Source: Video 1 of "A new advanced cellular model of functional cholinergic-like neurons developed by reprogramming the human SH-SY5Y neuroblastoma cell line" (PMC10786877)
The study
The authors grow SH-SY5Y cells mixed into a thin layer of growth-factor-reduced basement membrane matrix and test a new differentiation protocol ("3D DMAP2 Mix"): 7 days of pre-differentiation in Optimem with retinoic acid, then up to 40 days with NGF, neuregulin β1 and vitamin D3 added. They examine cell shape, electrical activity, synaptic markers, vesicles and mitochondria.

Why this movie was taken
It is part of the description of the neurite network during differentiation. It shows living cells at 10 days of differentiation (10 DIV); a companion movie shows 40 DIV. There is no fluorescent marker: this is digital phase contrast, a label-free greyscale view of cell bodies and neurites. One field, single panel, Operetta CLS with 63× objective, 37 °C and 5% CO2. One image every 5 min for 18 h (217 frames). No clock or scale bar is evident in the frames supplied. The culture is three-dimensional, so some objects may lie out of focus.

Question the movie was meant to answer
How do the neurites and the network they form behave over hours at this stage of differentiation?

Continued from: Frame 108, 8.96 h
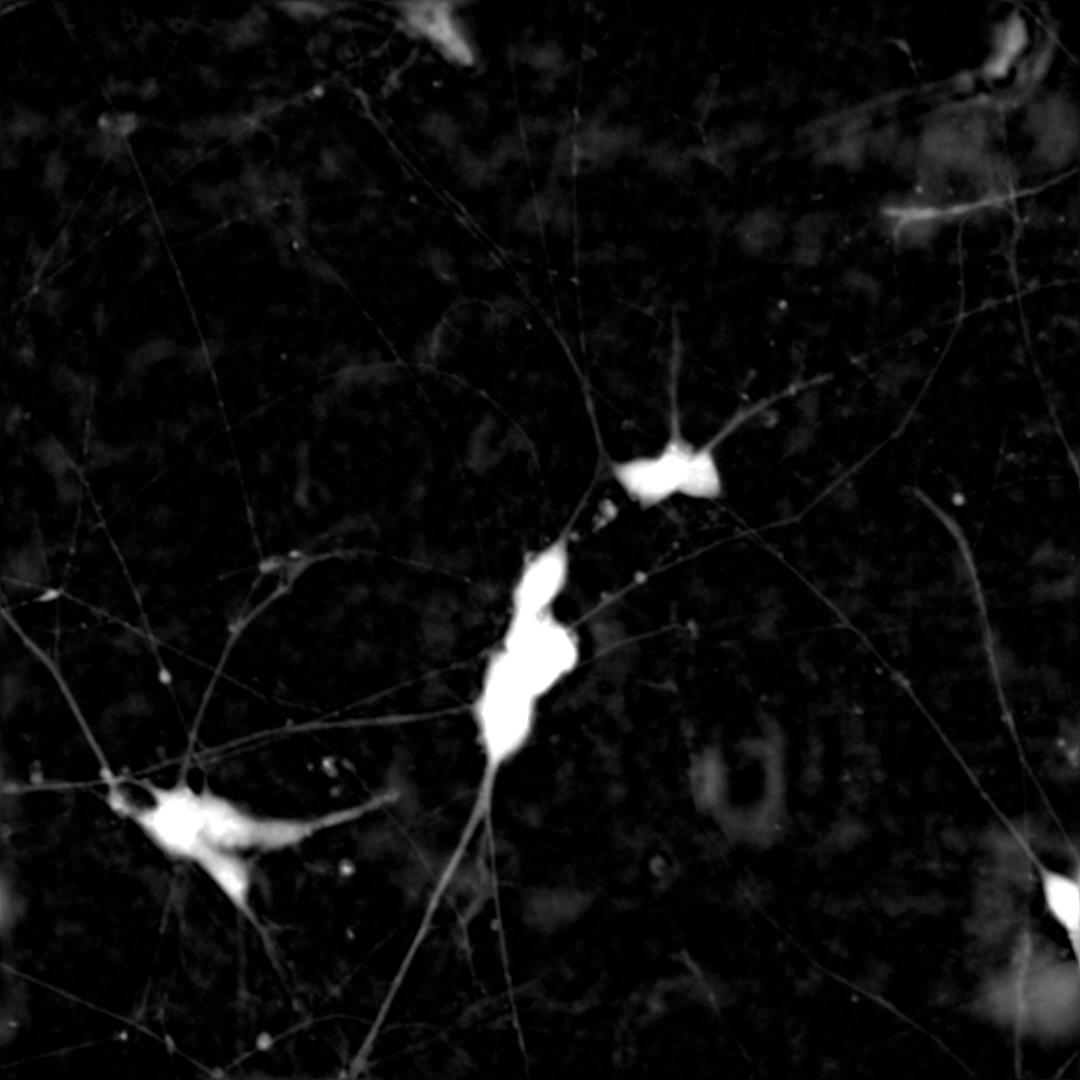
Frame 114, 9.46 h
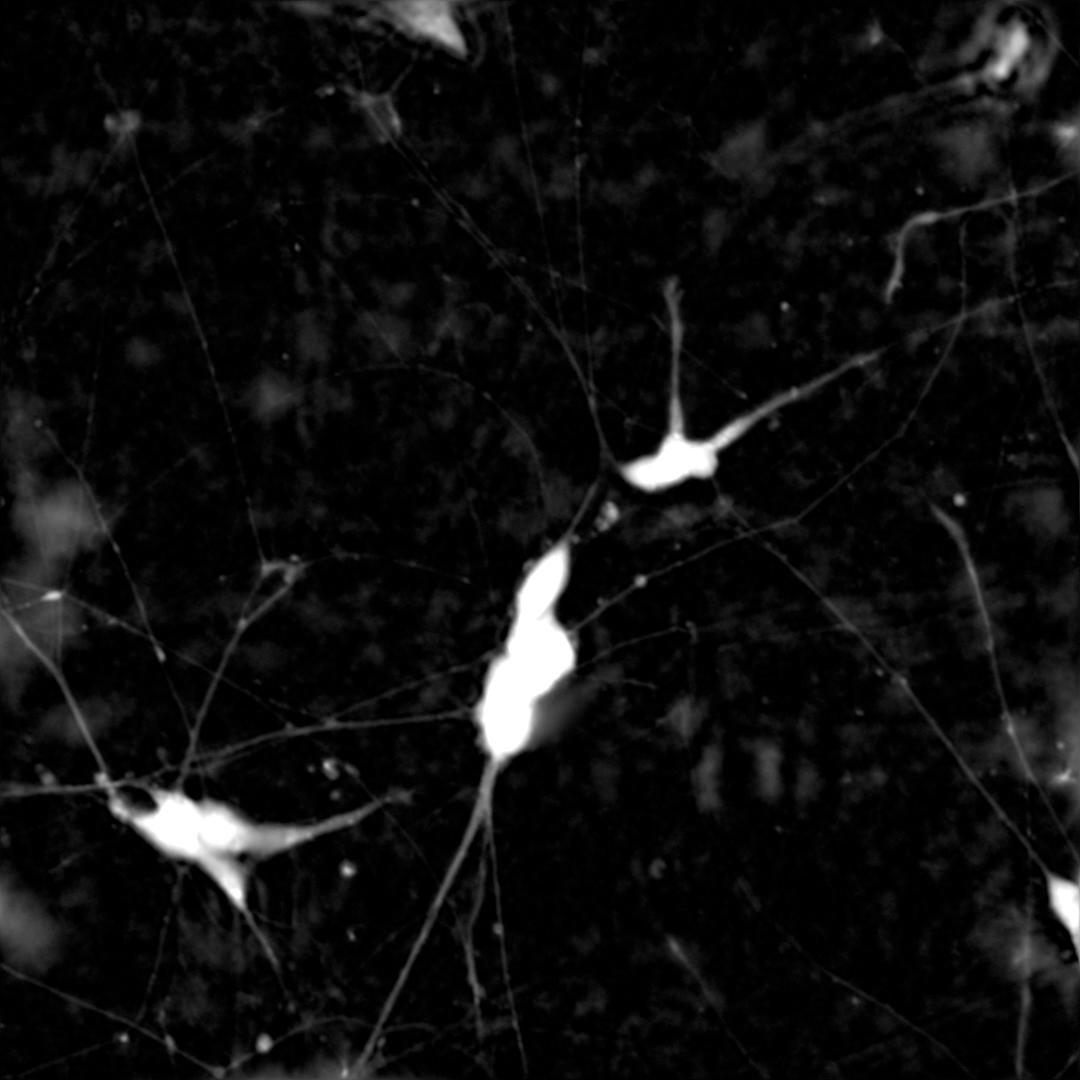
The growth cone that entered from outside has changed course by turning one of its side protrusions into the new leading shaft. It begins spread, with a forward tip and a short branch to the side. By 9.21 h the forward part has withdrawn and the branch has lengthened, leaving a near right-angle turn with a slender tip. Known growth cones turn this way when microtubules invade and stabilise one protrusion while the others collapse. What favoured this side is not visible.

The two neurites of the lone soma pair elongate and thicken, most clearly after 9.29 h, so the rebuilding after the probable division continues. The lateral one follows a pre-existing fine neurite, which may guide it by adhesion. Daughter cells do not visibly separate, so division remains unproven.

Below the group, the side branch extends with a thicker tip. The edge cell's cone retreats slightly, yet the long neurite stays bent, further weakening its role in the pull. The multipolar cell's lateral process holds.

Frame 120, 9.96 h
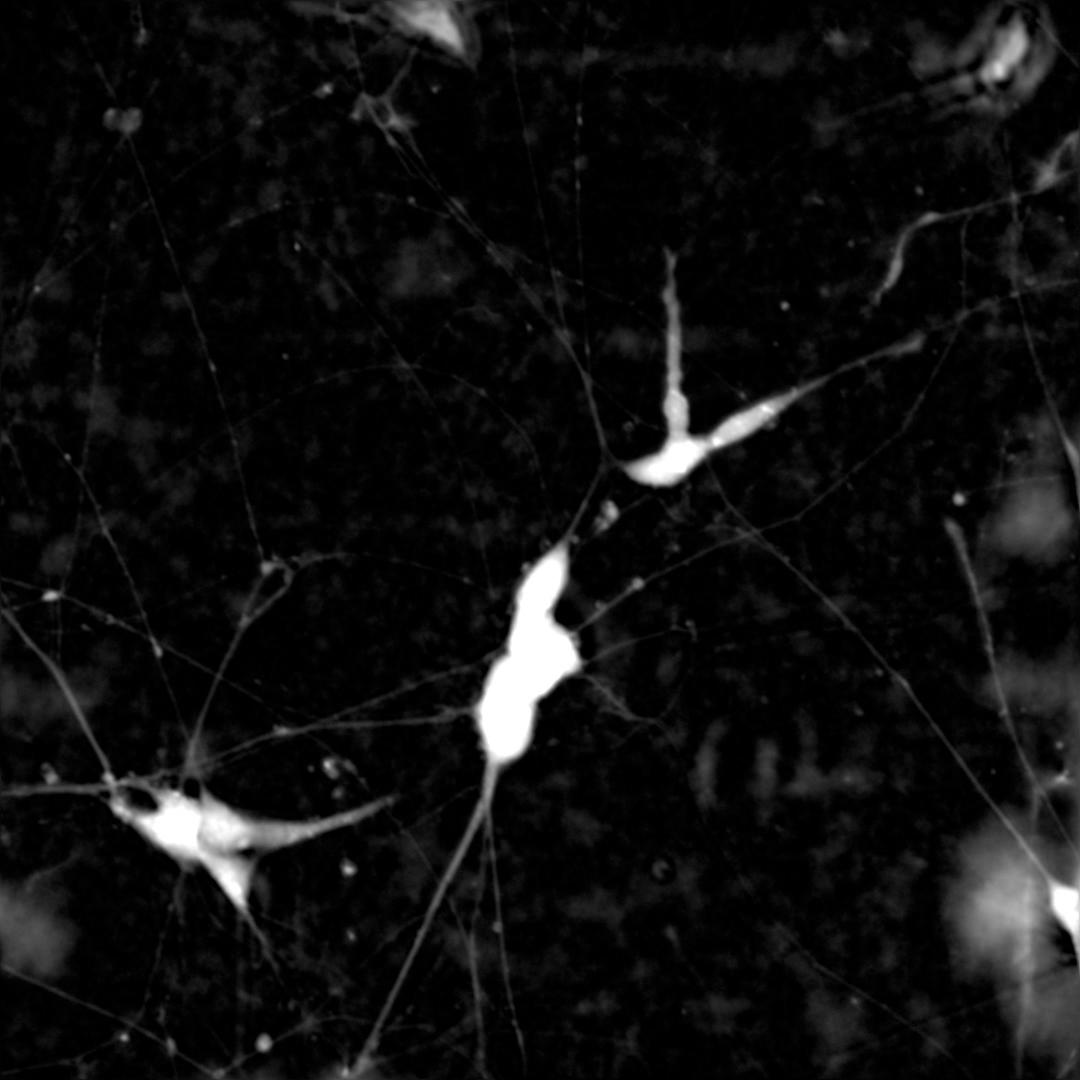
The outer half of the lone soma pair is now moving cell body into its rebuilt lateral neurite. A bulge at the neurite's base at 9.63 h becomes a spindle separated from the remaining soma by a narrow neck by 9.71 h, then lengthens outward while the tip keeps advancing. A smaller swelling enters the base of the upper process by about 9.88 h. This resembles somal translocation, in which motors and actomyosin move the nucleus into a leading process, so the spindle is probably one daughter cell leaving its sister. That strengthens the case for division, though no nucleus is visible and a bolus of cytoplasm could look similar.

The growth cone that turned holds its new course, and a broader, forked swelling follows along its shaft from the edge by 9.88 h, perhaps a second growth cone using it as a track.

The edge cell's cone withdraws further, while a fine process appears to meet its shaft farther back. The central group shows a finely branched process on its side, possibly new, although clearing haze may have revealed it.

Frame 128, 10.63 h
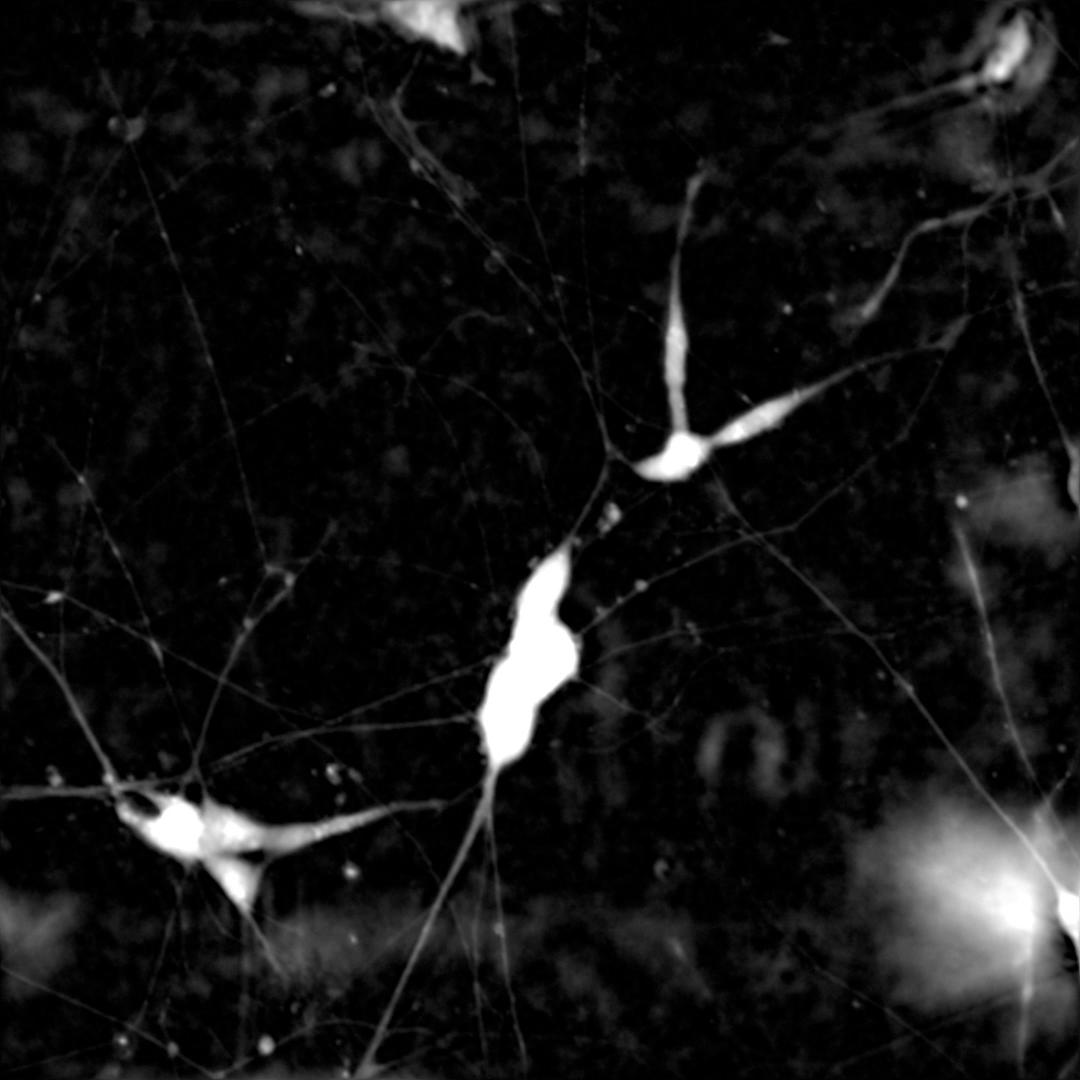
The outer half of the lone soma pair now appears to send a second body out along its upper process. A swelling sits at that process's base until about 10.38 h, then becomes a spindle well up the shaft by 10.63 h, as the tip advances and briefly forks. The lateral spindle gains little ground. Two spindles with a compact soma behind them fit two daughters moving apart and the undivided inner cell staying put, so I would revise "one daughter leaving its sister". No nuclei are visible, and cytoplasmic boluses remain possible.

The lateral tip reaches the thin neurite curving down from the edge, which becomes more angular nearby, possibly through contact and pull.

The multipolar cell's lateral process lengthens steadily and thins to a filament near the central group's lower neurites, its furthest reach so far; contact is unproven. The loop on its rising neurite closes late, probably as tension draws the strands together. The turned growth cone creeps forward.

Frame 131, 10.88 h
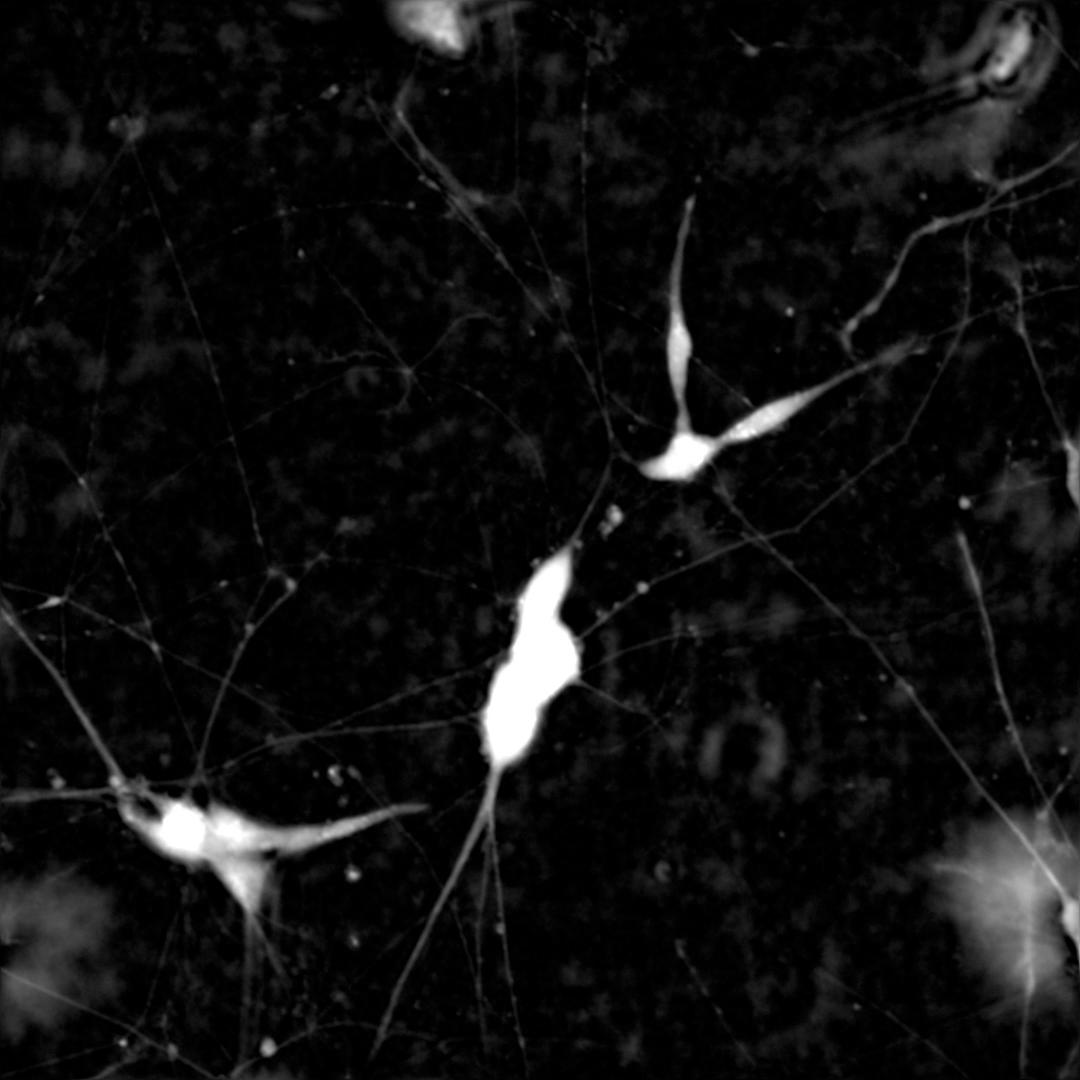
The lone soma pair's two outgrowing processes have stopped advancing and are giving ground at their tips, while the bodies inside them hold position. The upper process shortens steadily and loses its forked end, but its spindle stays midway along the shaft and becomes more compact. The lateral tip also retreats from the thin neurite ahead of it, which now follows a smoother curve. That recoil fits my earlier suggestion of contact and pull, probably ended by failed adhesion. Tip retreat without return of the spindles suggests that cell-body position and growth-cone advance are only loosely coupled here.

The multipolar cell's lateral process loses its terminal filament and slips back slightly, so its furthest reach was not anchored. By contrast, the turned growth cone keeps advancing and now ends in a small hook.

Near the upper cell, a short side protrusion appears to bridge to a neighbouring neurite, which is more angled there, possibly another contact under tension; overlap in depth remains possible.

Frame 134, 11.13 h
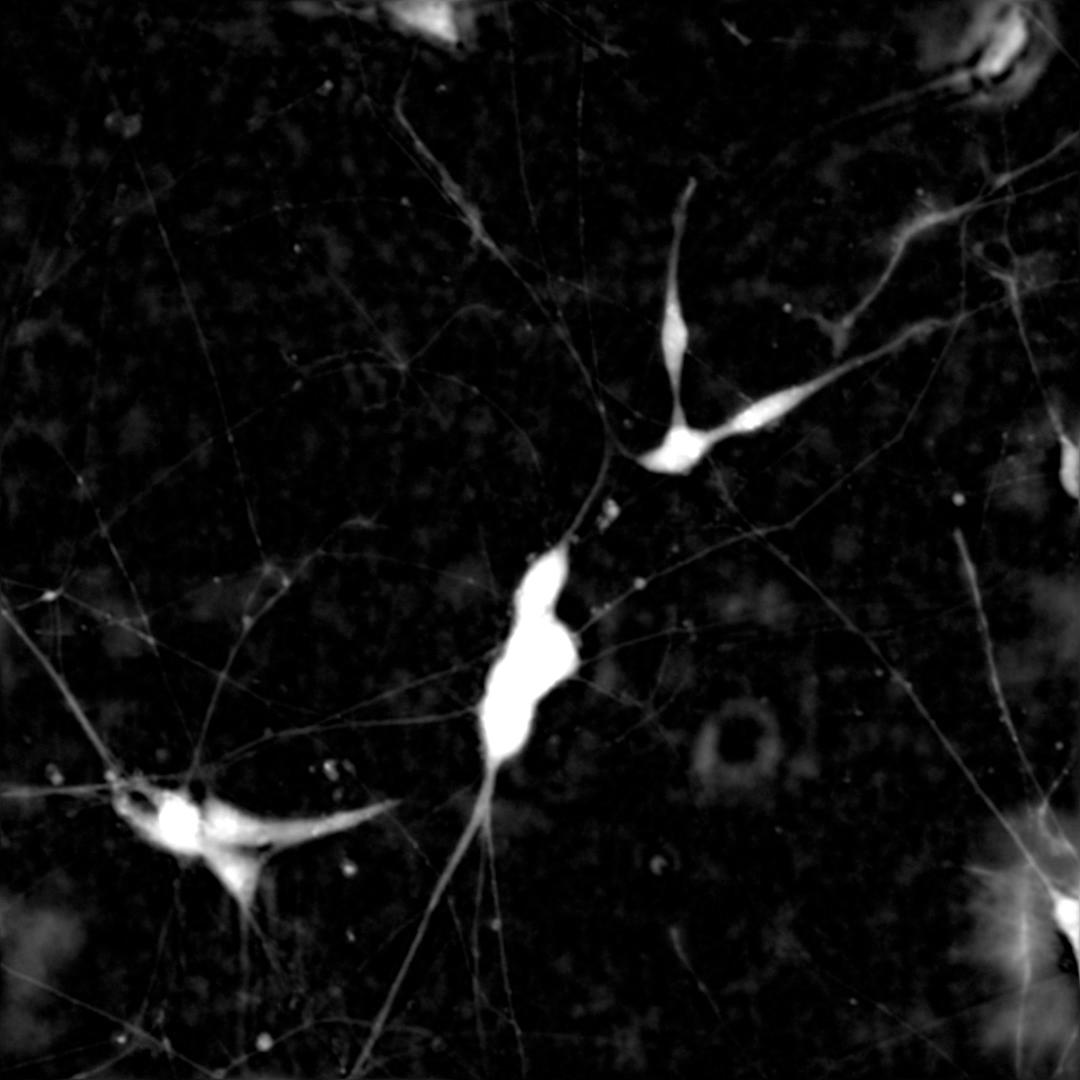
The tips of the lone soma pair have recovered within about 15 min, so the retreat I described was a brief pause rather than a lasting failure. The upper process extends again by 11.05 h, then slips back slightly. The lateral process advances to the thin neurite ahead of it once more, though contact cannot be told from overlap. Both spindles stay where they were, further evidence that tip advance and body movement are loosely coupled. Tip cycling this fast probably reflects actin turnover and adhesion in the growth cones, with the microtubule-supported shafts largely preserved.

The turned growth cone replaces its hook with a fork, sending a thin side protrusion toward the upper process. Its forward gain is small, so it is probably sampling directions again. The multipolar cell's lateral process withdraws further by 11.13 h, again without anchoring. The neurites below the central group, like the network's other long shafts, hold their courses and show no clear growth.

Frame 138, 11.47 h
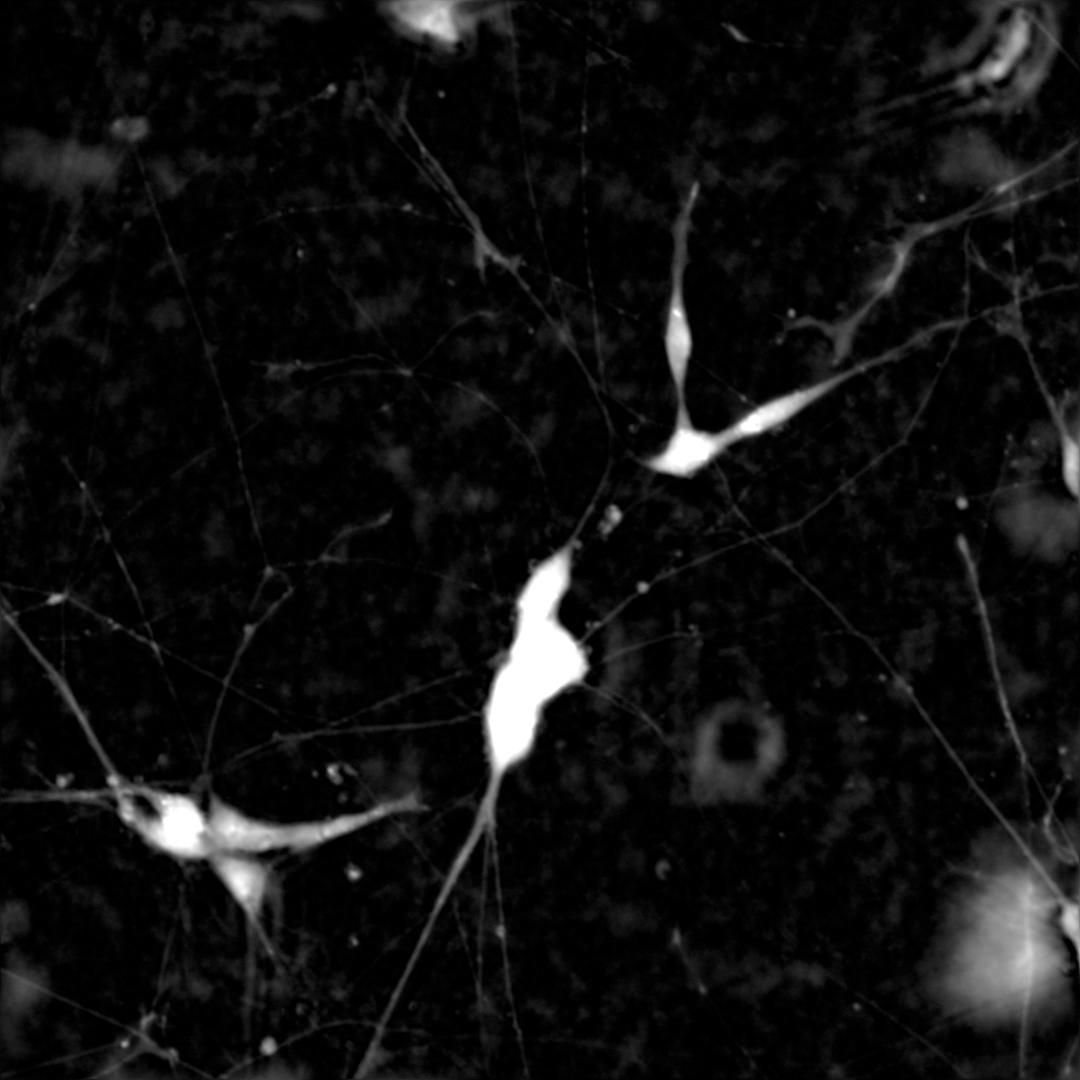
Growth is regaining ground at several tips, while the bodies in the lone soma pair's two processes stay parked. The multipolar cell re-extends its lateral process, ending in a small splayed tip by 11.47 h, so the previous withdrawal was another reversible cycle. At a star-shaped branch point between the multipolar cell and the upper cell's long neurite, a sideways branch replaces a tangle of short filaments with a straighter shaft and a frayed tip, probably as one protrusion is stabilised and the others collapse.

Material is also shifting along established shafts. The swelling behind the turned growth cone moves toward the tip, which gains little itself but lengthens its side protrusion. On the upper cell's long neurite, a swelling shifts toward the lone soma and sprouts a short side fork. Both fit travelling growth cones or actin-rich waves, though a cargo bolus is possible.

The pair's lateral process meets or crosses the thin neurite ahead, but contact remains unproven. The loop on the multipolar cell's rising neurite is open again, so I withdraw my reading of lasting closure under tension.

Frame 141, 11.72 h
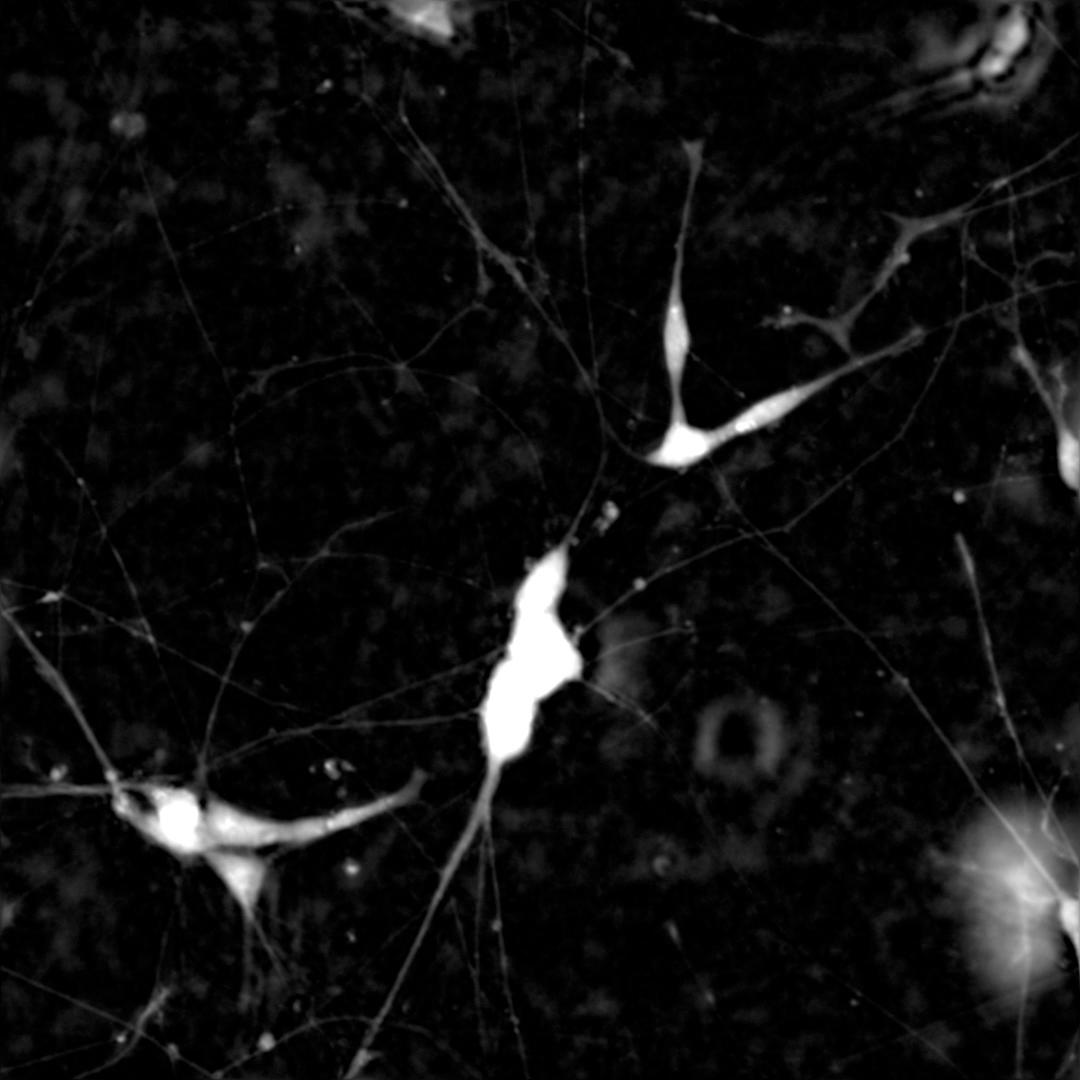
The finer neurites are being drawn into new alignments by what looks like contact and pull. The side fork on the upper cell's long neurite now meets the arm rising from the star-shaped branch point, and that arm, a loose curve before, runs almost straight to the junction. On the multipolar cell's rising neurite, the loop loses its inner strand, so the shaft now leads straight into the branch beside it. Strand detachment or zippering of adherent neurites could do this; overlap in depth cannot be excluded for either.

The lone soma pair's two tips go opposite ways. The upper process lengthens and ends in a splayed growth cone, while the lateral one withdraws from the thin neurite by 11.64 h, which regains a smooth curve, so that contact did not hold. Both spindles stay put.

The turned growth cone inches forward with a frayed tip, and the swelling behind it sprouts spikes, favouring active membrane over passive cargo. The multipolar cell's lateral tip curls upward without gain.

